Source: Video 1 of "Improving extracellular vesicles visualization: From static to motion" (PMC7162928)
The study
The authors develop protocols to isolate, label and image extracellular vesicles (EVs) from lung cancer cells, using electron microscopy and confocal microscopy. The EVs come from CRL-5908 cells, a human non-small cell lung cancer line resistant to first-generation tyrosine kinase inhibitors; the recipient cells are CRL-2868, a line sensitive to them.

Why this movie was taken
It is one of three time-lapse recordings of unfixed CRL-2868 cells given 20 µg/ml of CRL-5908 EVs, and follows an isolated cell. EVs carry the lipophilic membrane dye PKH67 (green); actin is labelled with SiR-actin (blue). Nuclei were stained with Hoechst, presumably the grey-white channel, though its colour is not stated. EVs were added five hours before imaging. Spinning-disk confocal, 60× water objective, 37 °C, 20 planes 1 µm apart, each location revisited every 5 min; exported at 5 frames/s and then edited to a chosen field and period. Some file frames are repeats. Single panel; no clock or scale bar is visible in the frames checked.

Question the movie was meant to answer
Where is the EV label relative to the cell, and do its distribution and the actin signal change over time?

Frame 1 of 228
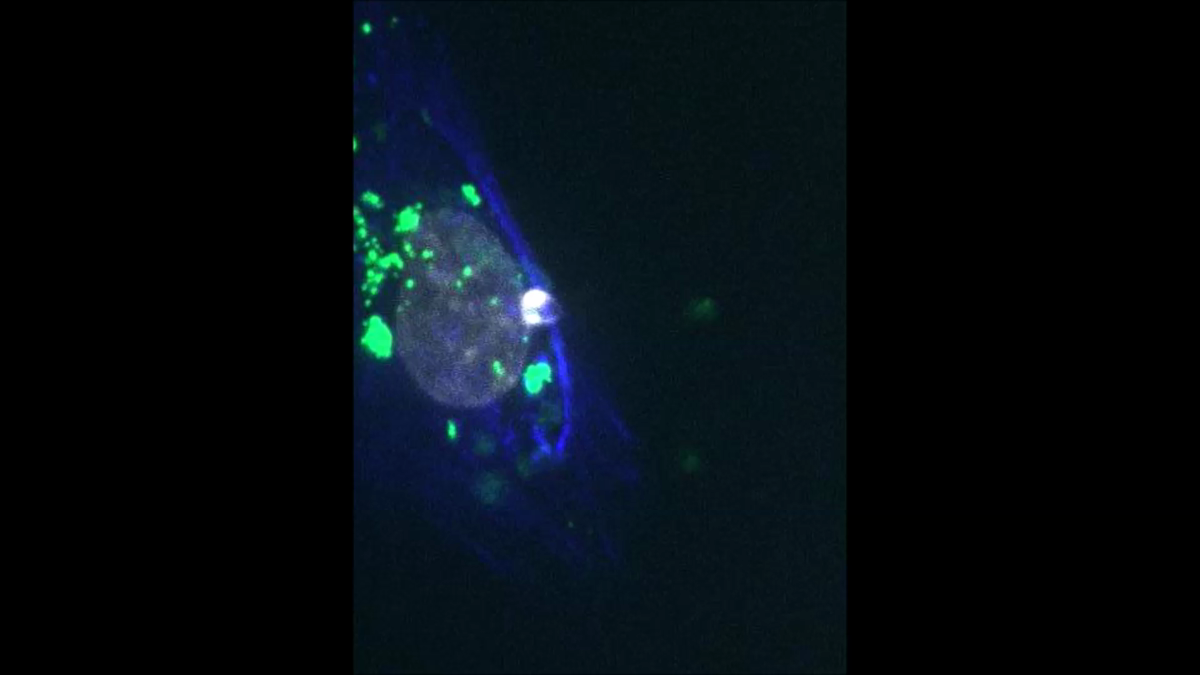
A single CRL-2868 lung cancer cell is handling membrane material from the drug-resistant CRL-5908 line, five hours after the vesicles were added. In other cells, EVs are mostly taken up by endocytosis or macropinocytosis, processes that often need actin, then carried along microtubules toward endosomes and lysosomes near the nucleus. The experiment asks where the PKH67-labelled membrane goes and whether the actin cytoskeleton changes with it.

Much of the label is already associated with the cell: small puncta crowd one side of the nucleus beside several much larger clumps, while only faint spots lie beyond the cell edge. This fits delivery into perinuclear endosomes or lysosomes that fuse or cluster. Individual EVs are too small to resolve, so each spot is probably many vesicles, a loaded compartment or a dye aggregate. Puncta overlapping the nucleus may lie above or below it.

The cell looks spread and adherent, with SiR-actin marking a thick, probably contractile cable along its free edge and finer fibres in the thin margin. The oval nucleus is intact with mottled chromatin, so the cell shows no sign of dying. The intensely bright body beside it could be condensed DNA, such as a micronucleus or an apoptotic fragment from another cell.

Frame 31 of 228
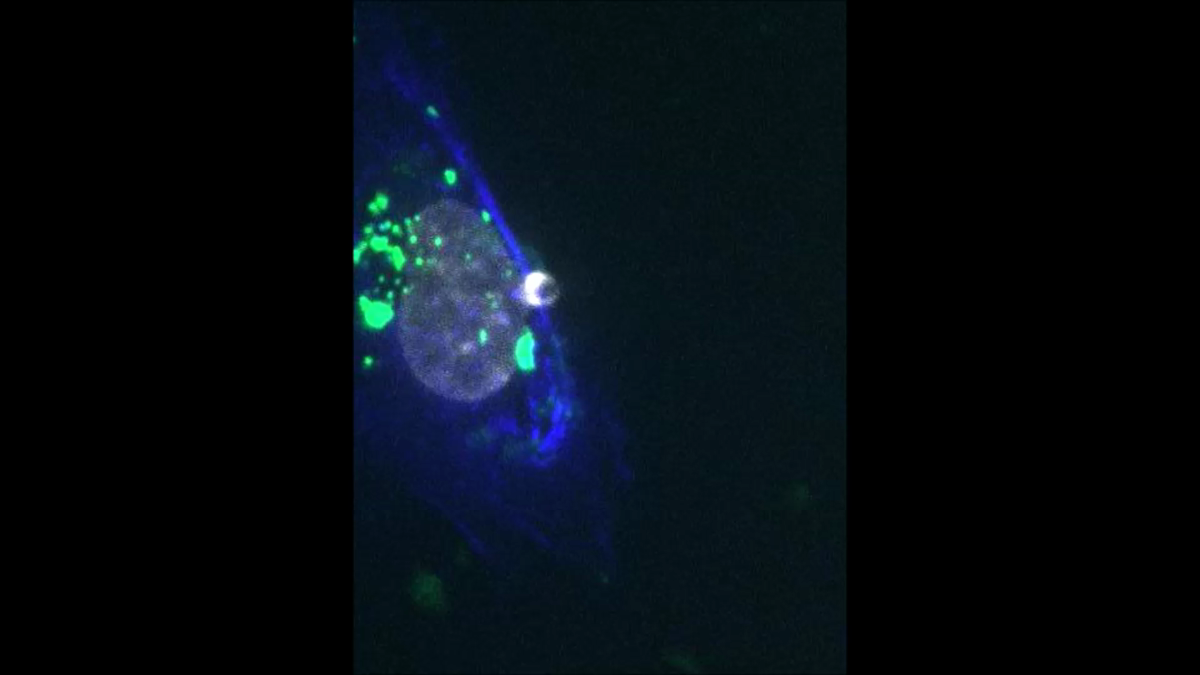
The cell keeps its PKH67-loaded compartments near the nucleus but reshuffles them. Small puncta still crowd the same side of the nucleus in new arrangements, and the large clump there stays close by. The clump on the opposite side changes from lobed to a crescent pressed against the nuclear edge, suggesting a deformable compartment or cluster squeezed between nucleus and cortex. Other spots change position along the cell margin and below the nucleus, probably through motor-driven transport, though five-minute sampling prevents tracking individual puncta securely. The faint spots outside the cell do not persist in place, as expected for drifting aggregates, and no uptake event is visible.

SiR-actin shows the edge cable staying straight above the bright DNA body, while below it the cable frays into a looser meshwork, so cortical tension may be redistributing locally. That body stays at the edge and now looks crescent-shaped around a dark centre, which favours an apoptotic fragment attached to the cell or being engulfed by it, without proving either.

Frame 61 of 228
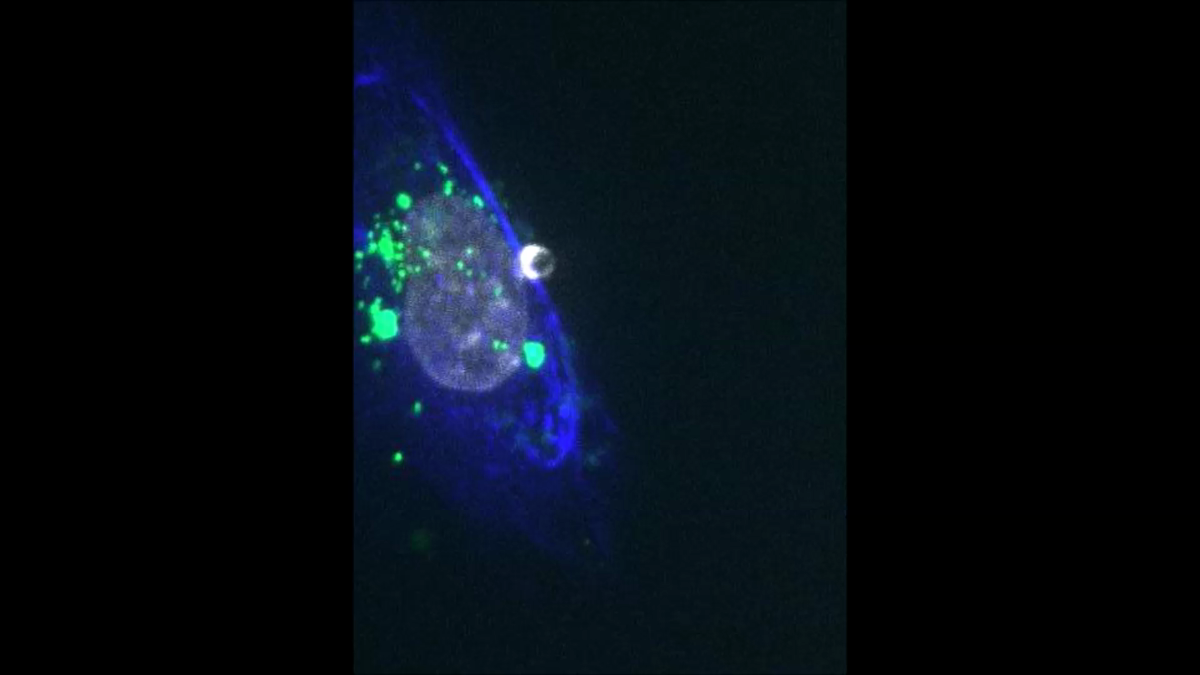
The cell keeps its EV-derived membrane around the nucleus while remodelling individual compartments. The PKH67 clump between nucleus and cortex goes from elongated to lobed, then compact and rounded, without leaving its place. This could be several endosomes or lysosomes repacking or fusing, or one soft cluster rotating; the frames cannot separate these. The large clump on the opposite side stays put, and its neighbouring puncta draw into a tighter group. A few puncta appear progressively farther below the nucleus, so probable microtubule transport runs outward as well as inward. Most label stays perinuclear, with no clear entry or release.

SiR-actin shows the frayed part of the edge gathering into a more continuous cable that curves below the nucleus, while fibres in the thin margin beyond it fade. The cell is probably bundling its cortical actin and withdrawing weakly anchored margin. The DNA-bright body slides along the outside of this cable relative to the nucleus, favouring surface attachment over completed engulfment. Nothing here ties the actin change to the EVs.

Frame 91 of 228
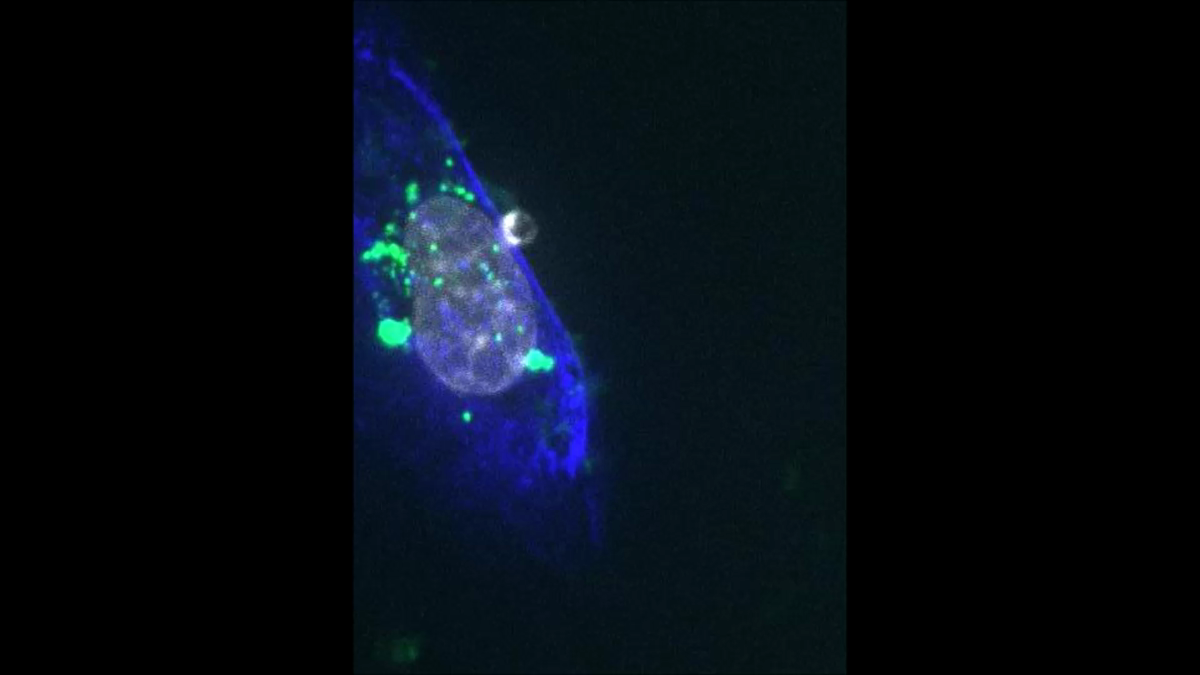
The cell continues to concentrate EV-derived membrane near its nucleus, with small compartments moving while the large ones mostly reshape in place. Puncta beside the nucleus draw from a scattered group into an irregular cluster, and the large clump next to them becomes rounder, consistent with docking or fusion of late endosomes or lysosomes. The clump on the opposite side goes from compact to lobed and now points toward the cortex, favouring several joined compartments over one rigid aggregate. A punctum that lingered far below the nucleus disappears from there as one appears close to the nuclear edge; if these are the same, it was probably carried inward along microtubules after a pause.

SiR-actin shows the lower cable bowing outward and its looped end becoming a broader bundle, while the margin below narrows to a faint tail, probably through contraction and local retraction. The DNA-bright body slides farther along the outside of the cable, strengthening the case for surface attachment.

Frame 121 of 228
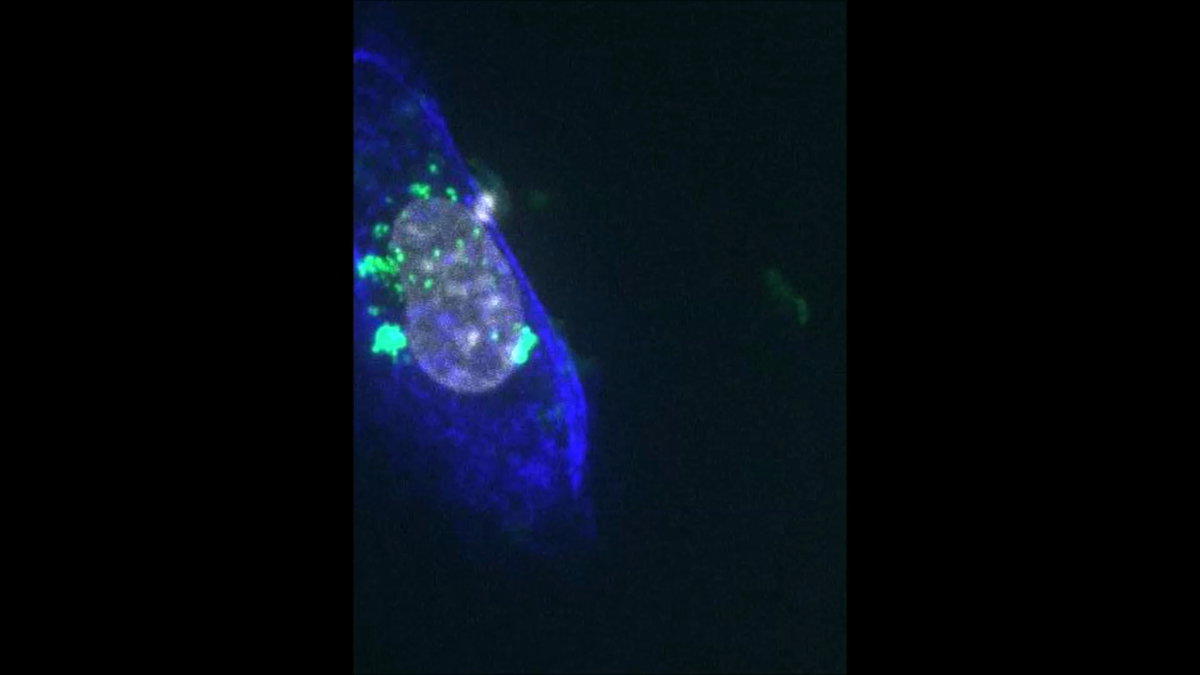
The cell keeps its EV-derived membrane beside the nucleus and may be adding a small carrier to a large store. The PKH67 punctum below the nucleus first shifts toward the large clump, then vanishes as a spot appears beside that clump. The spot lingers there, then is lost as the clump turns from round to lobed. If these are one carrier, it was probably transported inward and docked on a late endosome or lysosome, though the gaps leave its identity uncertain. The opposite clump lengthens along the nuclear edge, again behaving as soft, joined compartments.

SiR-actin shows the looped lower bundle tightening into a smoother, tapered cable while the upper edge and nucleus shift inward together, suggesting local contraction.

The DNA-bright body keeps sliding along the cable toward the upper pole of the nucleus while its outer shell fades, leaving a compact, two-lobed mass on the cable. Its Hoechst signal falls by about a third although the nucleus gets no dimmer, so a dead-cell fragment may be breaking up, or part of it may be leaving focus or entering the cell; surface attachment is now less certain. Faint label outside drifts without visible capture.

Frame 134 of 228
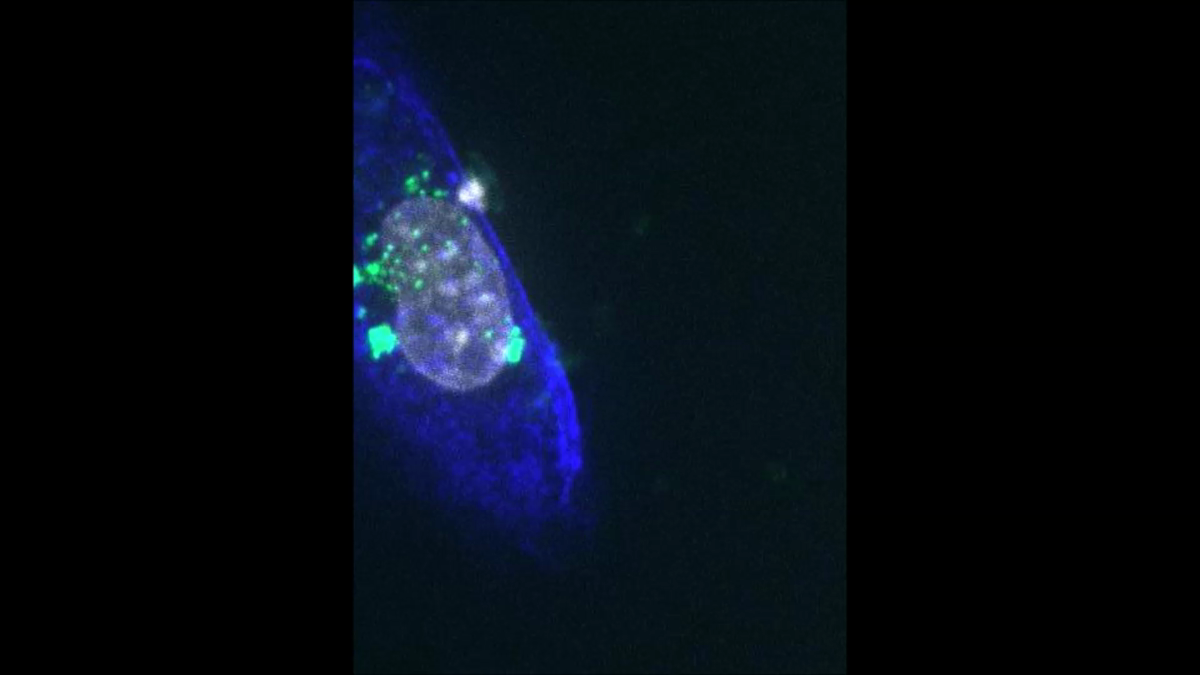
The cell draws its upper edge, nucleus and EV-loaded compartments inward almost as a unit, while the lower bulge of the edge shifts only about half as far and the thin margin below it stays put. That unevenness favours local contraction or body movement over stage drift alone. Both large PKH67 clumps keep their places against the nucleus, so they are probably held there by surrounding cytoplasm or cytoskeleton. The cluster of small compartments on one side loosens into more separate puncta, some overlapping the nucleus, suggesting reversible docking rather than fusion into one store, although part of the cluster is leaving the field.

SiR-actin shows a thin, taut cable beside the nucleus and, below it, a bundle that splits into roughly parallel strands, perhaps as tension is redistributed.

The DNA-bright body rounds up from two lobes and sits mostly outside the cable, which again favours surface attachment. A SiR-actin-rich spot now stands out just inside the cable beside it, possibly an adhesion or an early engulfment site, though neither function is shown. Faint outside label comes and goes, with no visible capture.

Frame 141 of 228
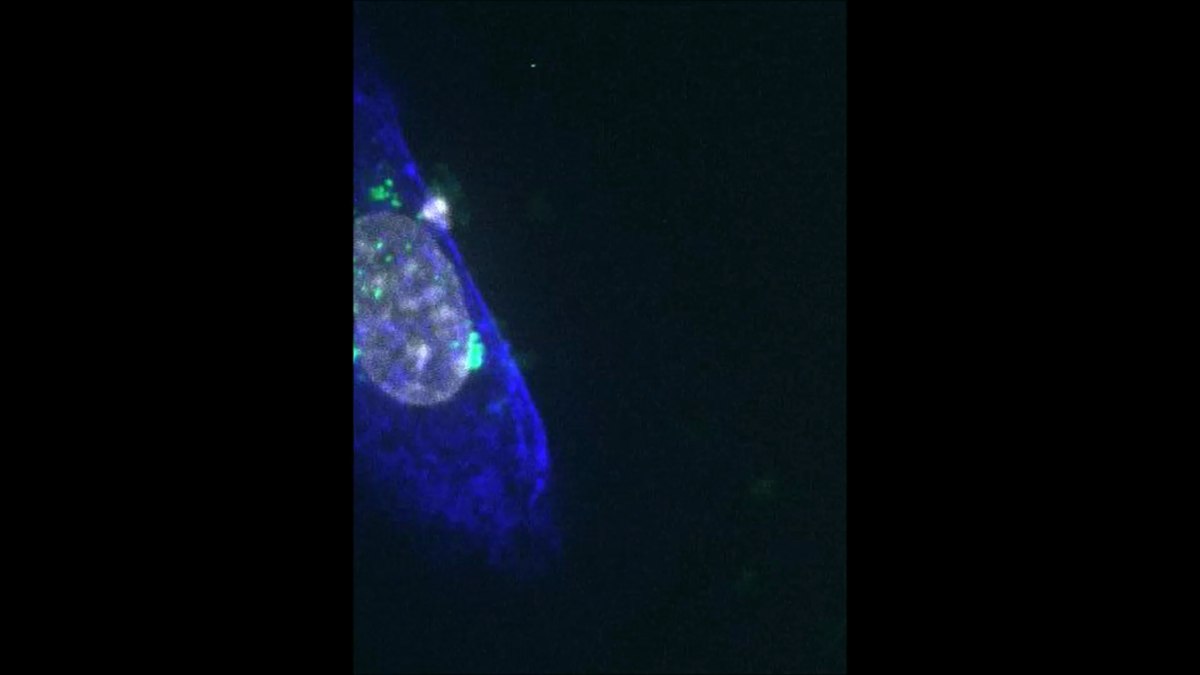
The cell jumps sideways almost as one piece: the nucleus, edge cable, lower bulge, thin margin and DNA-bright body all shift by similar amounts in the same direction. The shift is about a quarter of the nuclear width in a single image step, several times larger than any earlier sideways step of the nucleus, and the margin that held still before now moves with the rest. A stage or field displacement explains this jump best, although fast whole-cell movement or skipped time points remain possible. The opposite large PKH67 clump and many puncta are cut off by the field edge, so their loss does not indicate degradation or release.

The EV-derived membrane still in view stays perinuclear. The clump between nucleus and cortex remains elongated and slides slightly along the nuclear edge, while puncta above the nucleus draw closer together, probably clustering endosomes. Faint label beside the DNA-bright body and another patch along the cable appear to travel with the cell, suggesting some material clings to its surface; neither enters.

SiR-actin shows the lower bundle as two clearer strands. The DNA-bright body becomes more triangular but stays at the cable, consistent with continued attachment.

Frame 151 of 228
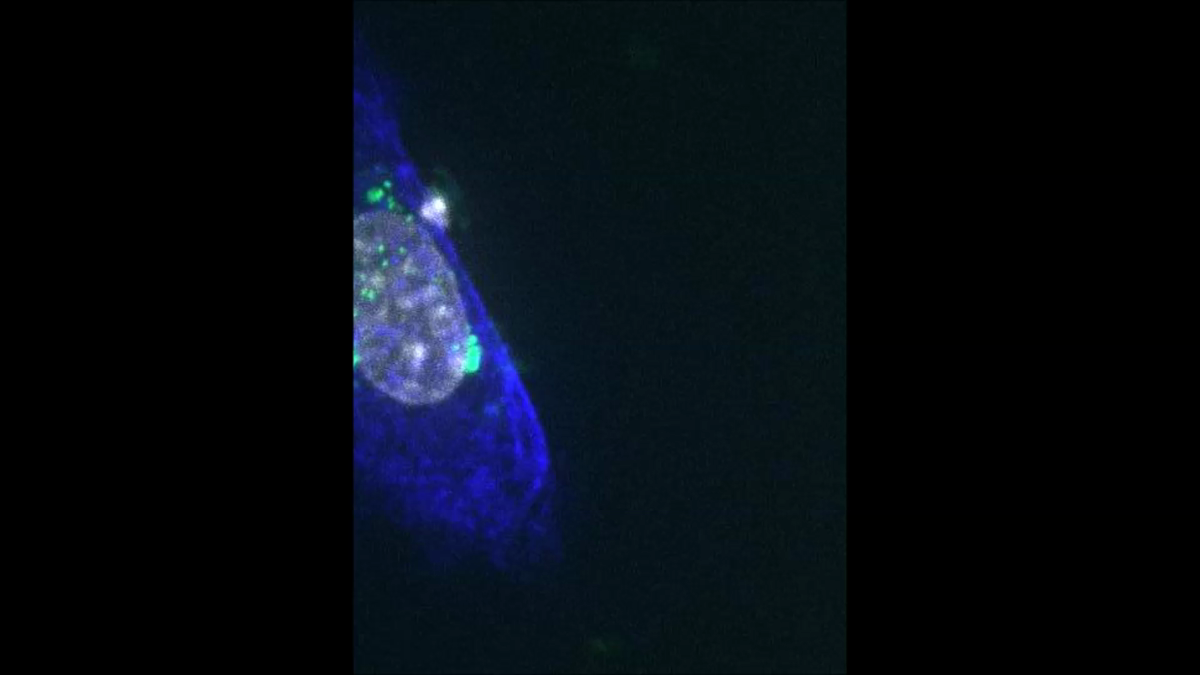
The cell pauses its sideways movement while small EV-loaded compartments keep rearranging. The nucleus and edge cable barely shift, and the large PKH67 clump keeps its lobed, elongated form against the nuclear edge, so this store looks stable over the short interval. Above the nucleus, one group becomes more compact while other puncta string out toward the nuclear edge, and those overlapping the nucleus take new positions. Short motor-driven movements are likely, but a change in height could contribute, since the chromatin foci also change shape.

SiR-actin shows the hooked lower end of the cable opening into finer strands that reach into the thin margin, probably local rearrangement of bundles rather than retraction.

The DNA-bright body rounds up without leaving the cable. Faint label beside it and along the cable persists while spots farther out change place, which strengthens the case for material stuck to the surface. No uptake is visible.

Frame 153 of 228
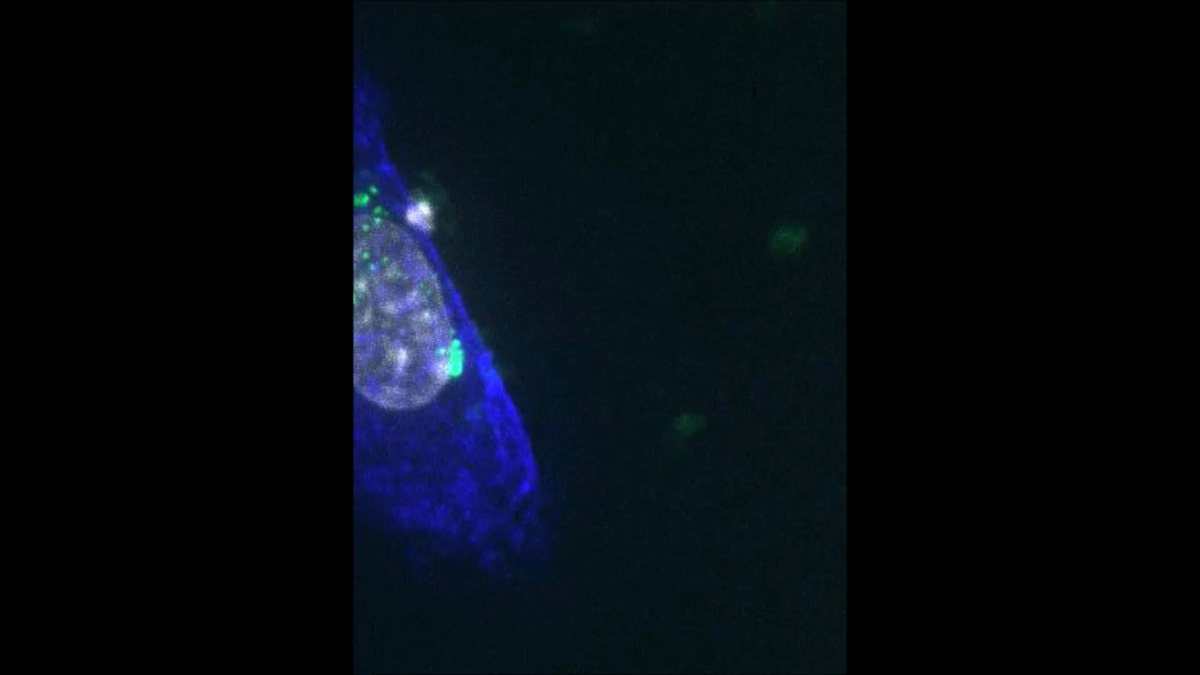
The cell and its cargo resume their sideways movement after the pause, but nearly as a rigid body. The nucleus, edge cable, DNA-bright body and large PKH67 clump shift by about the same amount in the same direction. A crawling cell would usually deform more between front and rear, so imperfect stage repositioning is the likelier cause, although migration cannot be excluded with much of the cell out of view.

Relative to the nucleus, the EV-derived membrane is mostly stable. The large clump stays at the same place on the nuclear edge and becomes only slightly straighter, while the puncta above and over the nucleus largely keep their pattern. Those no longer visible at the field edge were probably carried out of view.

SiR-actin keeps the edge cable taut, with its lower strands less clearly separated. Faint label beside the DNA-bright body again travels with it, supporting surface adhesion. Two diffuse patches appear far from the cell, probably out-of-focus floating aggregates; neither makes contact.

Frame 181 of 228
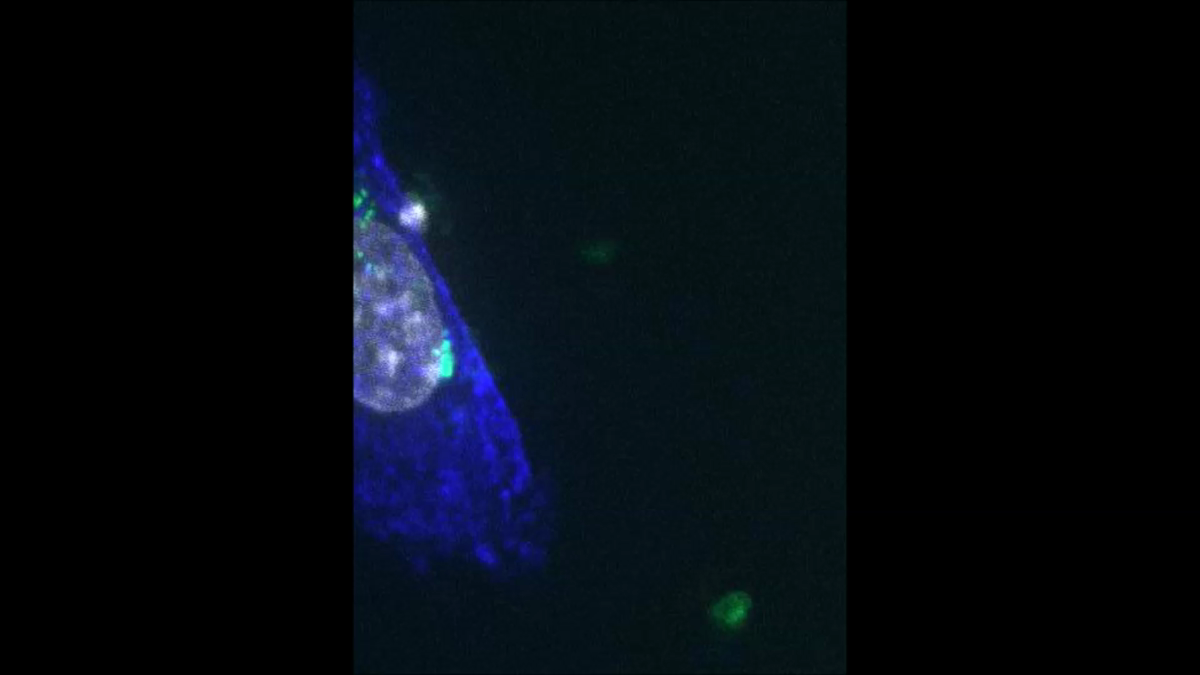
The cell keeps its main EV-derived store against the nuclear edge with little internal change. The PKH67 clump still consists of a compact rod with a small bead at its upper end and a faint spot on its nuclear side. These parts look more distinct, but the upper bead gets little or no farther from the rod, while the rod becomes smaller and dimmer. Dye bleaching or dilution is therefore a better explanation than the store coming apart, although its several parts do fit joined compartments, probably late endosomes or lysosomes. Puncta above the nucleus pack closer together, while fewer are visible over it, some probably carried past the field edge by a small, nearly whole-cell shift.

SiR-actin shows the lower cable losing its smooth outline as its hooked end breaks into short segments, while foci brighten along the lower margin. The cell may be redistributing contractile actin toward adhesions there, though a focus change could contribute.

The DNA-bright body and its faint label stay at the cable. Outside, large labelled aggregates drift past, one sharper than the rest, without being captured.

